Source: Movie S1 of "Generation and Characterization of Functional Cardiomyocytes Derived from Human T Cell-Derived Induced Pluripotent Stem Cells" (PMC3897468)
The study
The authors work with human induced pluripotent stem cells reprogrammed from peripheral blood T cells (TiPSCs) with Sendai virus vectors carrying OCT3/4, SOX2, KLF4 and c-MYC. These cells carry rearranged T cell receptor genes. The authors ask whether they can become functional heart muscle cells in vitro.

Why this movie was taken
It belongs to the first test of cardiac differentiation. TiPSCs were grown as floating aggregates (embryoid bodies, EBs) in low-attachment plates in serum-containing differentiation medium, with Wnt3a for the first 4 days. The movie shows one EB in suspension culture in a single greyscale view, apparently transmitted light; no fluorescent marker is mentioned and no drug treatment is stated. The TiPSC line (T05 or T07) and the day of culture are not given for this movie; EBs were generally analysed 30–60 days after differentiation began. No clock or scale bar is printed, the frame interval is not stated, and many frames are repeats.

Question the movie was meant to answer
Does an EB made from TiPSCs show any movement or shape change while in suspension, and if so, where and with what timing?

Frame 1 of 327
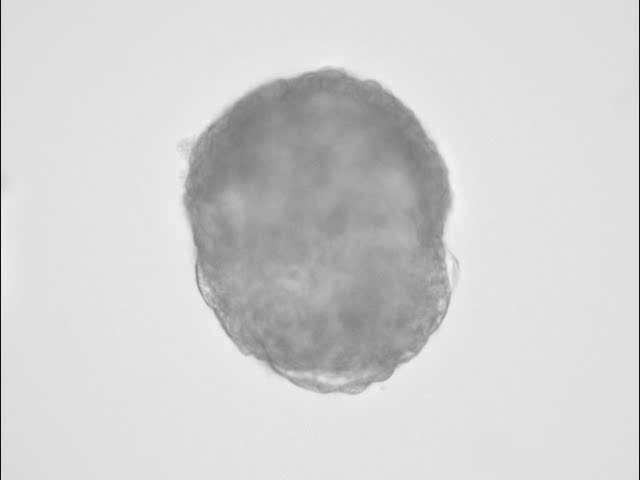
This embryoid body is a free-floating ball of differentiating cells descended from a T cell that was reprogrammed to pluripotency. Because the cells cannot attach to the plate, they adhere to one another and, in embryoid bodies generally, sort into derivatives of all three germ layers. Wnt3a given during the first four days is meant to push some of them toward mesoderm, the source of heart muscle. Any cardiomyocytes that form would couple through gap junctions; each spontaneous action potential would let calcium in, trigger further release from internal stores and shorten the sarcomeres, pulling the surrounding tissue in rhythm. The movie therefore asks whether cells with rearranged T cell receptor genes can still build such a contractile tissue.

Here the aggregate is compact and intact, with a smooth boundary and few loose cells. It is already regionalised: a dense mass fills most of it, a shallow waist on one side hints at two lobes, and a thin sheet, probably epithelium, lifts off the lower end over a clear, probably fluid-filled space. Transmitted light shows thickness and density rather than cell identity, so cardiomyocytes cannot be picked out, and one frame cannot tell whether the tissue is resting or contracting.

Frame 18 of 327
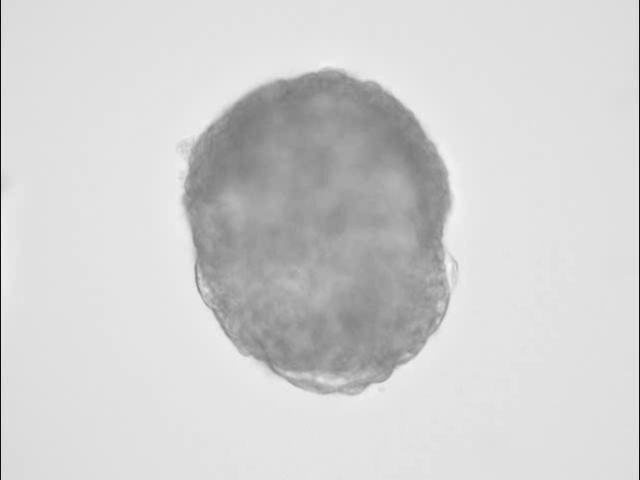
The embryoid body stays almost still over this interval, with no complete contraction and relaxation. The one change is a slow creep, strongest beside the waist, where the margin of the lower lobe draws inward from the thin membrane lying over it and the clear gap between them becomes easier to see. The movement is spread over the whole interval and amounts to less than half a percent of the body's length, while the rest of the outline and the fluid-filled blister at the lower end keep their shape.

Such a slow, one-directional creep could be the tail of a beat that ended before the movie began, with soft tissue still settling while the muscle is in electrical and mechanical rest. That is a guess: a displacement this slight could also be passive settling or a small tilt of the floating aggregate. Cardiac contraction would be supported if the same region moved again and returned to this position.

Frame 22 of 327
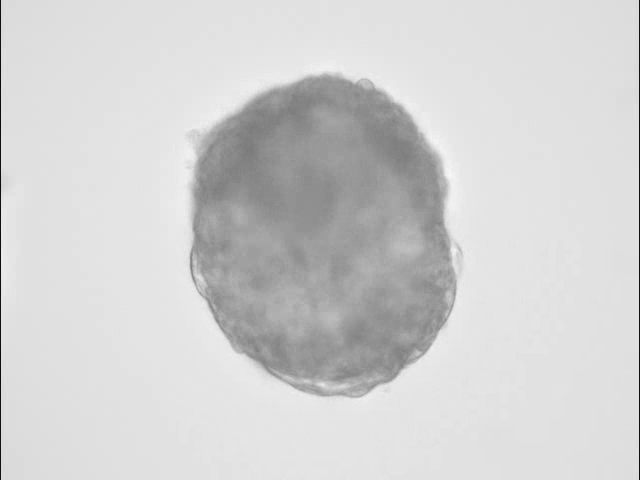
The embryoid body now deforms actively, most likely because cardiomyocytes are contracting together, with the clearest drawing-in around its upper lobe. Both flanks of that lobe move inward, more on the side opposite the waist, and its crown drops by nearly 2% of the body's length. The lower lobe widens on both sides; its end pushes out first and then eases back slightly. Drift would carry every edge the same way, so tissue above is probably squeezing softer tissue and fluid below.

The interior moves much further than the outline: tissue in the middle of the upper lobe travels toward the lower end by about 8% of the body's length. The centre of the upper lobe becomes denser while the middle of the lower lobe clears. Bunching of contracting tissue could do this, but so could a roll of the floating aggregate by some ten degrees, which would also expose the small vesicle near the crown. Both may contribute, so which cells shorten is not settled.

Most of the change arrives in the first step, with no relaxation yet. The lower lobe margin beside the waist now moves outward, opposite to its earlier inward creep, which strengthens the guess that the first movement was the end of a beat. Rhythm remains unproven until the shape recovers and the cycle repeats.

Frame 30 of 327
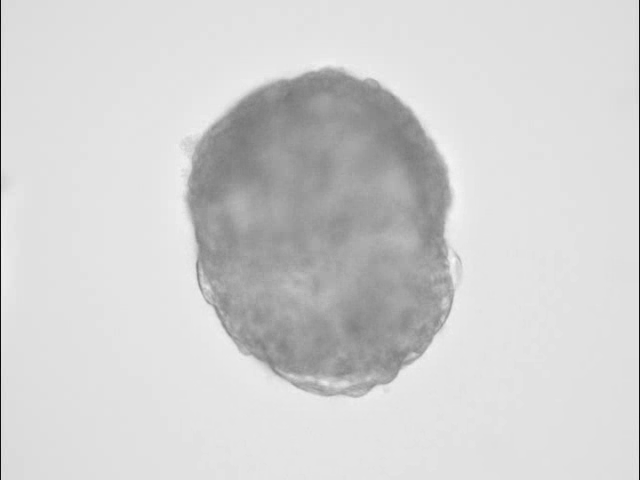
The embryoid body now relaxes, which completes the contraction and makes a muscle-like beat much more likely than settling or a one-way roll. It first holds its shortened shape, then the movement reverses: the crown rises, both flanks of the upper lobe spread outward, and the lower lobe narrows so that the waist deepens again. The dense central patch disperses, as expected if bunched tissue thins while lengthening. At the lower end, the tissue pulls back from the overlying sheet and the clear space reopens, fitting a soft, passive half that is no longer being squeezed.

In cardiomyocytes generally, calcium is pumped back into the sarcoplasmic reticulum and out of the cell, cross-bridges detach, and elastic recoil restores length. That is probably what happens here, although calcium is not visible. The recovery is still progressing at the last step, and a regular rhythm requires another cycle.

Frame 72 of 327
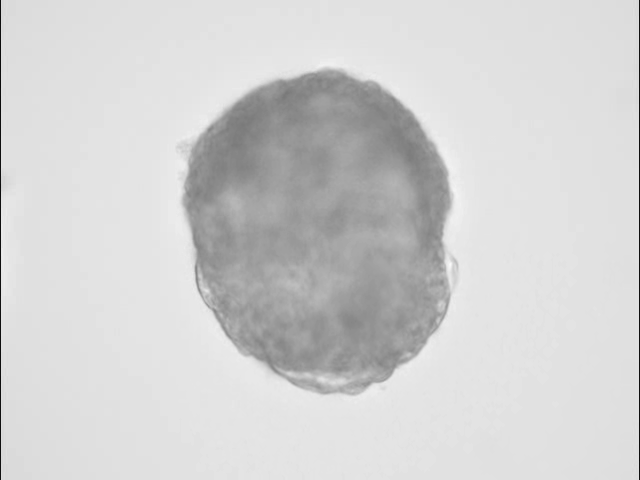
The embryoid body completes its relaxation and then rests, so the shortening seen earlier was a brief event separated from any next beat by a much longer quiet phase. Most of the remaining recovery comes early: the upper lobe's flank opposite the waist spreads slightly further outward, while the lower lobe beside the waist draws in and its end retracts a little. After that the outline barely changes, and the clear space under the thin sheet stays open, as expected if the lower half is no longer being squeezed.

This quick recovery with a faint slow tail fits cross-bridges releasing first, followed by viscoelastic settling of the surrounding non-muscle tissue. During such rest, spontaneously active cardiomyocytes generally drift toward threshold before firing again; that is probably happening here, but membrane voltage is invisible. The shape now resembles the rest before the contraction, supporting a reversible cycle, though one complete beat still does not establish a regular rhythm.

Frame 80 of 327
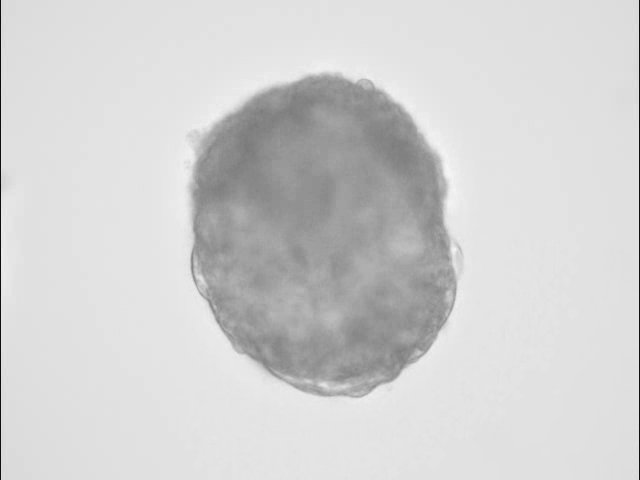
The embryoid body contracts a second time, and because the same tissue repeats the same deformation after a rest, spontaneous beating by coupled cardiomyocytes is now the best explanation. The upper lobe again draws in both flanks and lowers its crown, while the lower lobe bulges on both sides and the waist flattens. The dense patch deepens, interior tissue again slides toward the lower end by about a tenth of the body's length, and the small vesicle reappears beside the crown, so any roll that exposes it probably belongs to each beat rather than being random drift.

Shortening is well under way after the first step and nearly complete by the next; the tissue then holds its shape with no clear relaxation. In cardiomyocytes generally, such a plateau reflects calcium staying high enough to keep cross-bridges cycling. The repeated pattern suggests that activation recruits the same muscle each time, probably from a stable pacemaking site. This onset, at frame 74, comes 54 frames after the last, but two onsets cannot establish regularity, and the unknown frame interval prevents a rate.

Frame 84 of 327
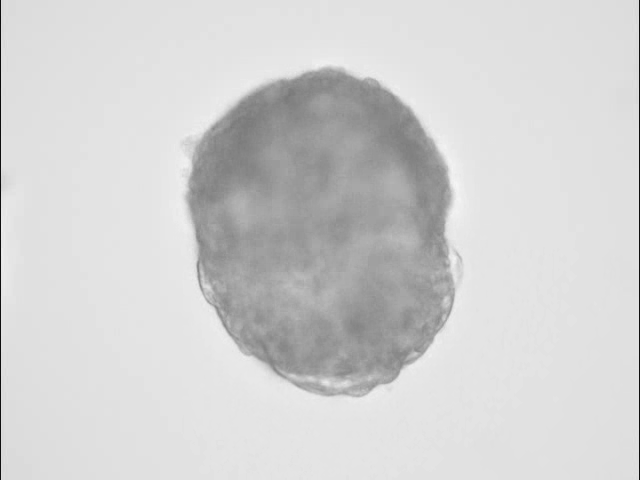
The embryoid body relaxes from its second contraction, retracing the path it took after the first, so the same tissue has now shortened and recovered twice. The upper lobe lengthens and widens together: its crown rises, both flanks spread outward and the dense central patch breaks up. The lower lobe narrows, mostly on the side opposite the waist, and the waist deepens again. Recovery proceeds through both steps and may not be finished. The vesicle beside the crown sinks back toward the margin, supporting a small roll tied to each beat.

At the lower end, the tissue withdraws while the overlying sheet hardly moves, so the clear space deepens; fluid probably flows back beneath the sheet as pressure from the contracting lobe falls. Such coordinated release suggests that calcium is falling almost together across coupled cardiomyocytes, although neither calcium nor the coupling is visible. Regular timing still needs a third onset.

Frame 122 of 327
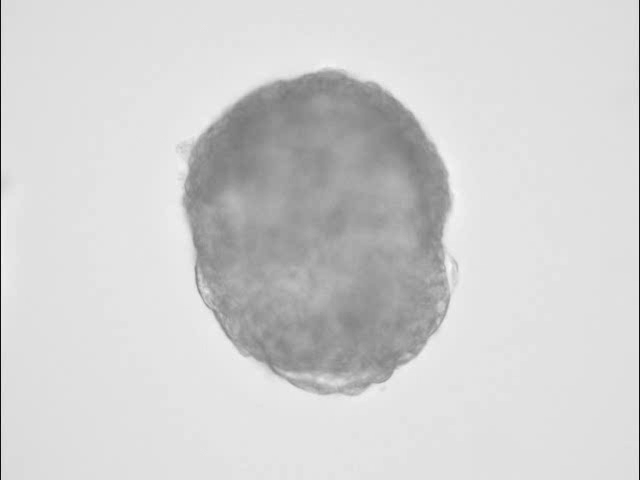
The embryoid body finishes its second relaxation and returns to rest, repeating the quiet phase that followed the first beat. Most of the remaining recovery comes in the first step: the upper lobe's flank opposite the waist eases outward, the lower lobe beside the waist draws in, and its end retracts slightly. A barely perceptible creep in the same directions follows, and the vesicle near the crown almost disappears into the margin. The same fast recovery and slow tail after both beats supports passive viscoelastic settling, though a small residual roll of the floating aggregate could contribute.

No third contraction appears, including any weak or local twitch. The only other movements, near frames 96–98 and 112, shift all edges together by about half a percent of the body's length without changing its shape, so they are passive nudges rather than beats from a second pacemaking site. The cardiomyocytes are probably in electrical diastole, with calcium low and membrane voltage drifting toward threshold. If the first interval of 54 frames holds, the next beat should begin near frame 128; its arrival there would be the first real evidence of regular timing.

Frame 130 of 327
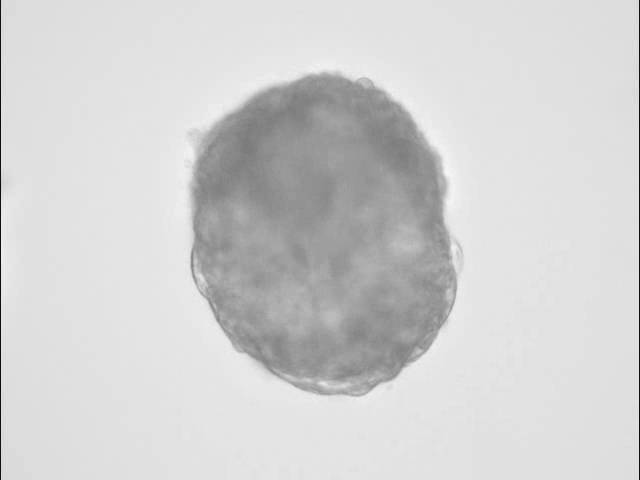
The embryoid body begins a third beat at frame 124, about four frames sooner than the first interval predicted, so contraction now looks rhythmic though perhaps not perfectly even. The two intervals are 54 and 50 frames; repeated frames blur each by a frame or two, and the true rate remains unknown. This spacing suggests that a stable pacemaking site, probably spontaneously depolarising immature cardiomyocytes, sets the pace without outside stimulation, and modest beat-to-beat variation is well known in such cells (PMC6773847).

Shortening is fast: most of the change appears in the first step and it is essentially complete by the next. In that first step the lower end is already pushed fully out and the flank opposite the waist is about three-quarters drawn in, while the crown is only about half down and the waist-side flank lags. Then both flanks are in, the crown has dropped, the central dense patch has deepened and the waist flattens. The clear space under the lower sheet narrows, supporting displacement of soft tissue and fluid. The shape then holds with no clear relaxation. The uneven timing shows that the whole aggregate does not simply tip over, but the steps are too coarse to tell a spreading wave from mechanical delay.

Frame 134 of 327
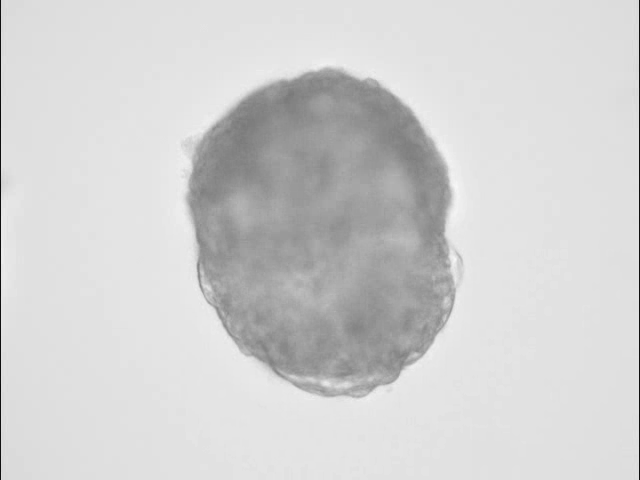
The embryoid body relaxes from its third beat by the same route as before, so contraction and recovery are now reproducible across three cycles. The crown of the upper lobe rises mainly in the first step, while its flanks spread mostly in the second. The dense central patch breaks up, and the vesicle beside the crown sinks toward the margin. The lower lobe again narrows chiefly on the side opposite the waist, the waist deepens, and the clear space beneath the lower sheet widens.

The slight lag between crown and flanks could reflect uneven release of tension or the small roll that accompanies each beat; these steps are too coarse to separate them. Underneath, cardiomyocytes are probably clearing calcium and detaching cross-bridges while the stretched surroundings recoil. The shortened state lasts only a small part of the roughly 50-frame cycle, which would leave the tissue ample time to recover before firing again. Relaxation may not yet be complete.

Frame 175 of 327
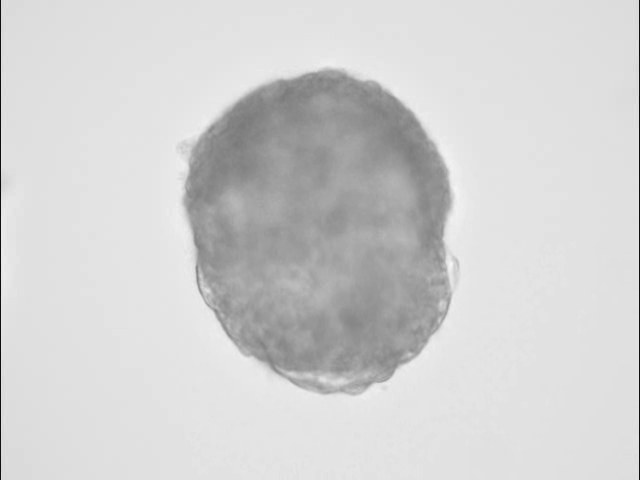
The embryoid body finishes its third relaxation and returns to rest, with no fourth contraction visible by the end of this interval. About two-thirds of the remaining recovery comes in the first ten frames: the upper lobe's flank opposite the waist eases outward, the lower lobe beside the waist draws in, and its end retracts slightly. The vesicle near the crown sinks almost into the margin. The lower lobe's opposite edge also shifts a little outward, so part of this final recovery is probably a small roll back to the resting position rather than muscle lengthening alone.

The rest is a slow creep in the same directions, lasting well into the quiet phase, with no local twitch. This repeated quiet phase fits one dominant pacemaker and cardiomyocytes in diastole, though their membrane voltage is invisible. By now 51 frames have passed since the third onset, against earlier intervals of 54 and 50, so the next contraction should begin very soon; a clearly longer pause would argue for a less steady rhythm.

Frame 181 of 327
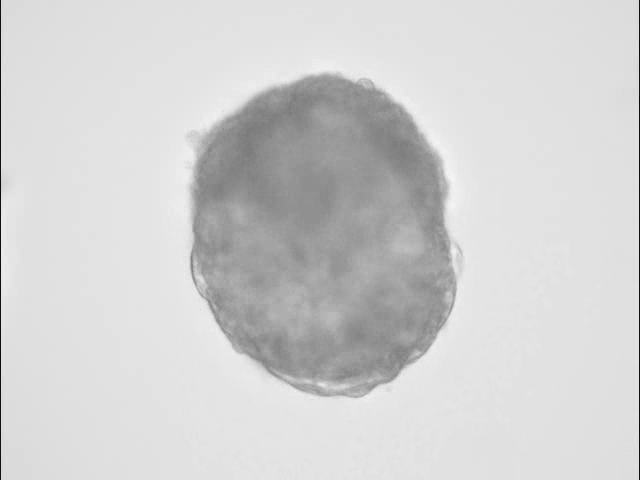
The embryoid body starts a fourth beat on schedule, which strengthens the case for a stable pacemaker driving electrically coupled cardiomyocytes. The tissue is still resting at frame 177 and has begun to move by frame 179, 55 frames after the third onset. Three intervals of 54, 50 and 55 frames make a chance series of twitches unlikely.

Frame 179 catches the beat about halfway. The lower end is already pushed out as far as it will go and tissue in the middle of the body has slid nearly half its distance toward that end, while the crown has made only about a third of its drop and the waist-side flank is less than half in. The vesicle beside the crown emerges. By frame 181 both flanks are clearly in, the crown is lower, the dense central patch has merged and deepened, the waist has flattened and the clear space under the lower sheet is narrower.

Motion that reaches the lower end early and the crown late cannot come from a simple roll, in which every part would move in step. Either soft tissue below gives way first as force builds, or activation spreads toward the crown; the outline alone cannot decide. No relaxation is visible yet.

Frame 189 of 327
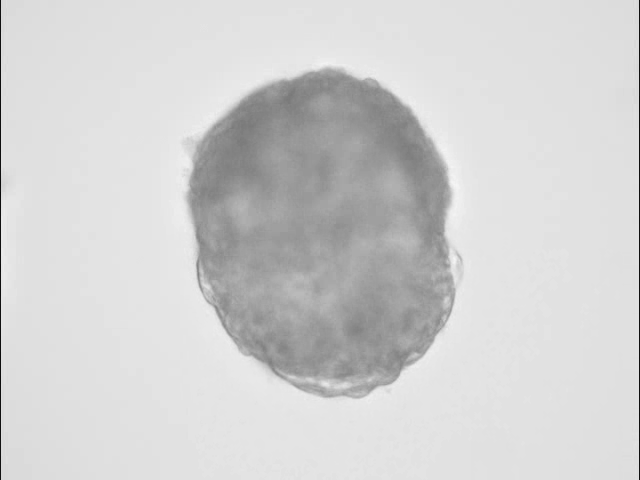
The embryoid body reaches its peak shortening, holds it briefly and then relaxes from the fourth beat, so the whole contraction cycle, as well as its onset, keeps repeating. The upper lobe stays compact through frame 185. By frame 188 its central patch has lost most of its extra density and the crown and the shoulder opposite the waist are roughly halfway back, while the waist-side flank has moved little and tissue near the lower end is still displaced. At frame 189 the crown has recovered, the waist-side flank springs outward and the vesicle sinks; part of the flank opposite the waist remains drawn in.

Release therefore begins about 8 frames after onset and appears first near the crown and last toward the lower end, opposite to the order in which movement began. Tension may fall unevenly across the cardiomyocytes, or the softer lower tissue may simply recoil more slowly. A roll alone would not give this order. The lower lobe narrows opposite the waist, and the clear space beneath its sheet widens, consistent with elastic recoil. Calcium removal is probably ending cross-bridge force, though it cannot be seen. The vesicle still protrudes slightly, so relaxation is probably incomplete.

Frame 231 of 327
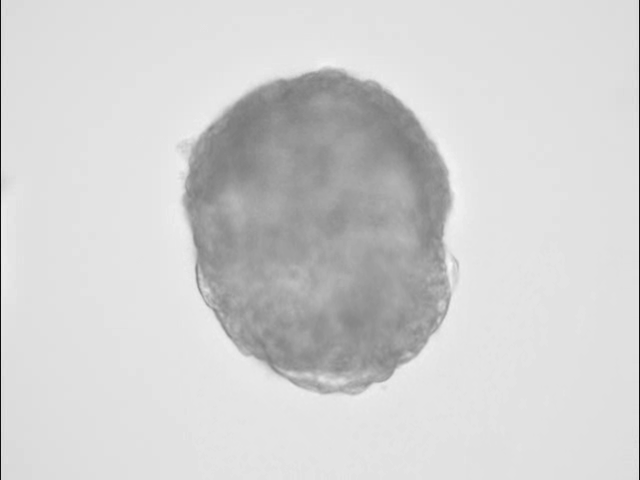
The embryoid body finishes its fourth relaxation and returns to rest, so the heart-muscle-like tissue again spends most of its cycle quiet. Most of the remaining recovery comes early: the upper lobe's flank opposite the waist eases outward while the flank on the waist side barely moves, the lower lobe beside the waist draws in, and its end retracts slightly. A faint creep follows, and the vesicle near the crown sinks into the margin. This one-sided finish again suggests a small roll back to the resting position along with viscoelastic recoil.

No fifth contraction or local twitch is visible by frame 231. The cardiomyocytes are probably in diastole, with the pacemaking cells drifting toward threshold. By now 52–54 frames have passed since the fourth onset, still within the spread of earlier intervals, so the rhythm has not visibly slowed. A beat within the next few frames would keep it regular; a longer rest would suggest beat-to-beat variation in the pacemaker.

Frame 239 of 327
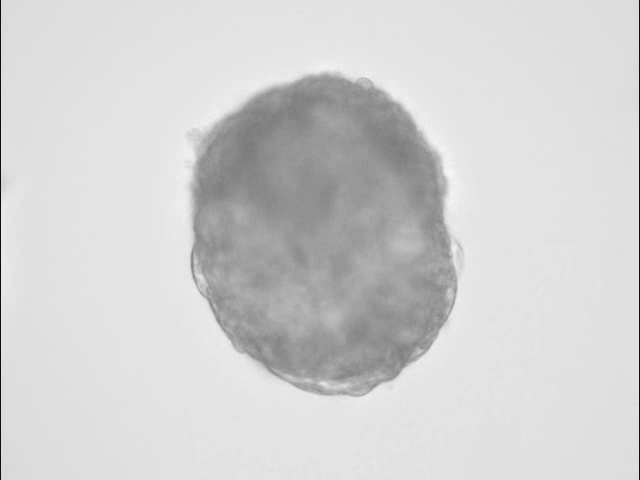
The embryoid body fires a fifth beat within the expected window, so its rhythm has not visibly slowed. The onset falls at frame 233, 54 frames after the fourth, close to the earlier spacing. That favours one dominant pacemaking site, with only modest beat-to-beat variation.

The order of movement repeats. At frame 234, already well over halfway into the shortening, the lower end is pushed fully out and the upper lobe's flank opposite the waist is about 60% drawn in, while the crown is about half down and the waist-side flank lags. By frame 235 the crown is lower, the dense central patch has merged, and the lower lobe bulges as its clear space narrows. Flank opposite the waist and lower end thus both move early, so neither can be named as the place where activation starts. Rising calcium is probably recruiting cross-bridges across coupled cardiomyocytes while soft tissue gives way around them.

From frame 236 to 239 the shape barely changes, so the muscle is holding its shortened state, with no clear relaxation yet.

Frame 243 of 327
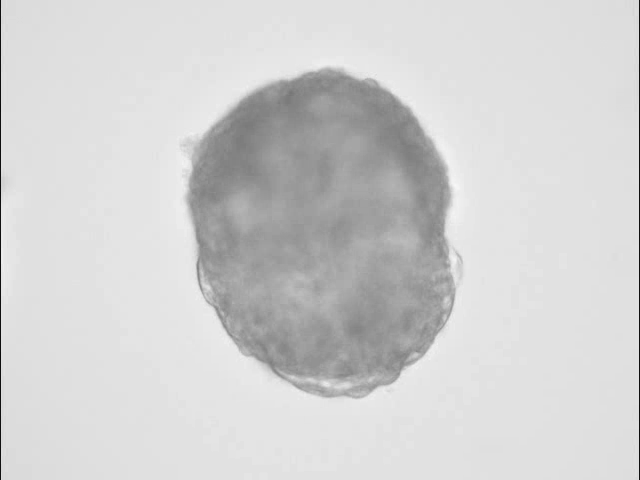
The embryoid body relaxes from its fifth beat, so contraction, brief hold and release still follow the same course with no sign of the muscle weakening. By frame 241 the dense central patch of the upper lobe is breaking up, and the crown and the shoulder opposite the waist are about halfway back, while the waist-side flank has recovered less and the lower half has hardly begun to return. By frame 243 the crown has recovered, the waist-side flank has spread and the vesicle beside the crown has largely sunk. The lower lobe narrows mainly opposite the waist, and tissue withdraws from the sheet at its end, reopening the clear space as squeezing eases.

The same crown-to-lower-end order appeared in the fourth beat. The flank opposite the waist starts back early at its shoulder but is still partly drawn in at frame 243, so it does not recover first as a whole and its early start says little about where a pacemaker lies. Falling calcium is probably letting cross-bridges detach as stretched tissue recoils, the softer lower half more slowly. Some recovery remains, since the vesicle still protrudes slightly.

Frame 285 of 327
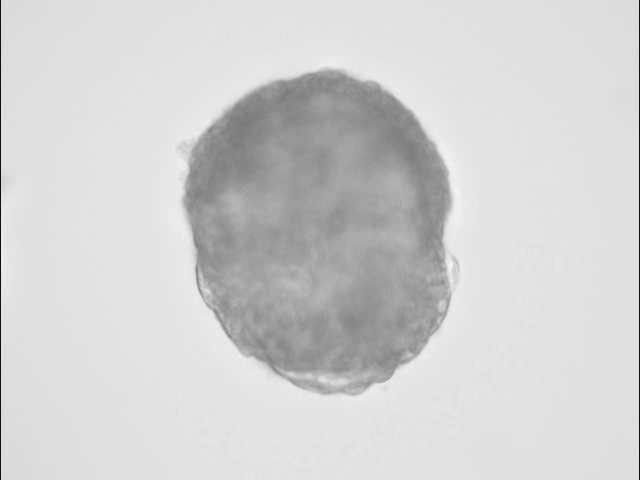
The embryoid body completes its fifth relaxation and stays at rest, returning to nearly the same relaxed shape as after the earlier beats. About two-thirds of the remaining recovery is over by frame 250: the upper lobe's flank opposite the waist eases outward, the lower lobe beside the waist draws in, its end retracts slightly, and the vesicle near the crown sinks into the margin. These edges move partly in the same direction, so a small roll back probably still accompanies elastic recoil. The remainder follows as a slow creep through the quiet phase.

With no visible build-up of residual shortening over five beats, the cardiomyocytes are probably clearing calcium fully between contractions, although calcium itself is invisible. No sixth beat or local twitch appears by frame 285, 52 frames after the fifth onset. That remains within the earlier spacing, so pacemaking cells are probably nearing threshold; a beat within the next few frames would preserve the rhythm.

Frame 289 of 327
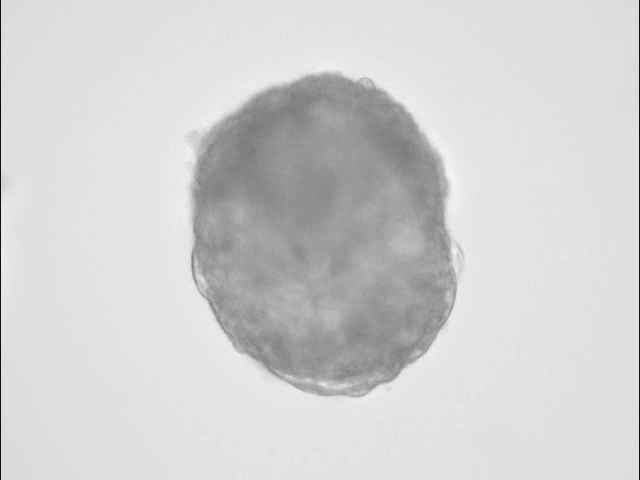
The embryoid body fires a sixth beat on schedule, so the five onset-to-onset intervals are now 54, 50, 55, 54 and 54 frames and regular pacemaking is well supported. This onset falls at frame 287; only the second interval stands out as slightly short, close to the limit of what repeated frames can resolve.

Frame 287 catches the beat earlier than any before. Tissue in the middle of the body and in the lower lobe has begun to slide toward the lower end, that end bulges outward, and the upper lobe's flank opposite the waist edges inward, while the crown has not dropped at all. The vesicle begins to emerge. The crown thus moves last, as in the fourth beat, and the flank opposite the waist shares its early start with the lower half. By frame 289 both flanks are in, the crown is lower and the dense central patch has merged. The lower lobe bulges on both sides and its clear space narrows.

Calcium release is probably spreading quickly through coupled cardiomyocytes, building cross-bridge force, but early movement may mark soft tissue that yields first rather than cells that fire first. Relaxation has not begun.

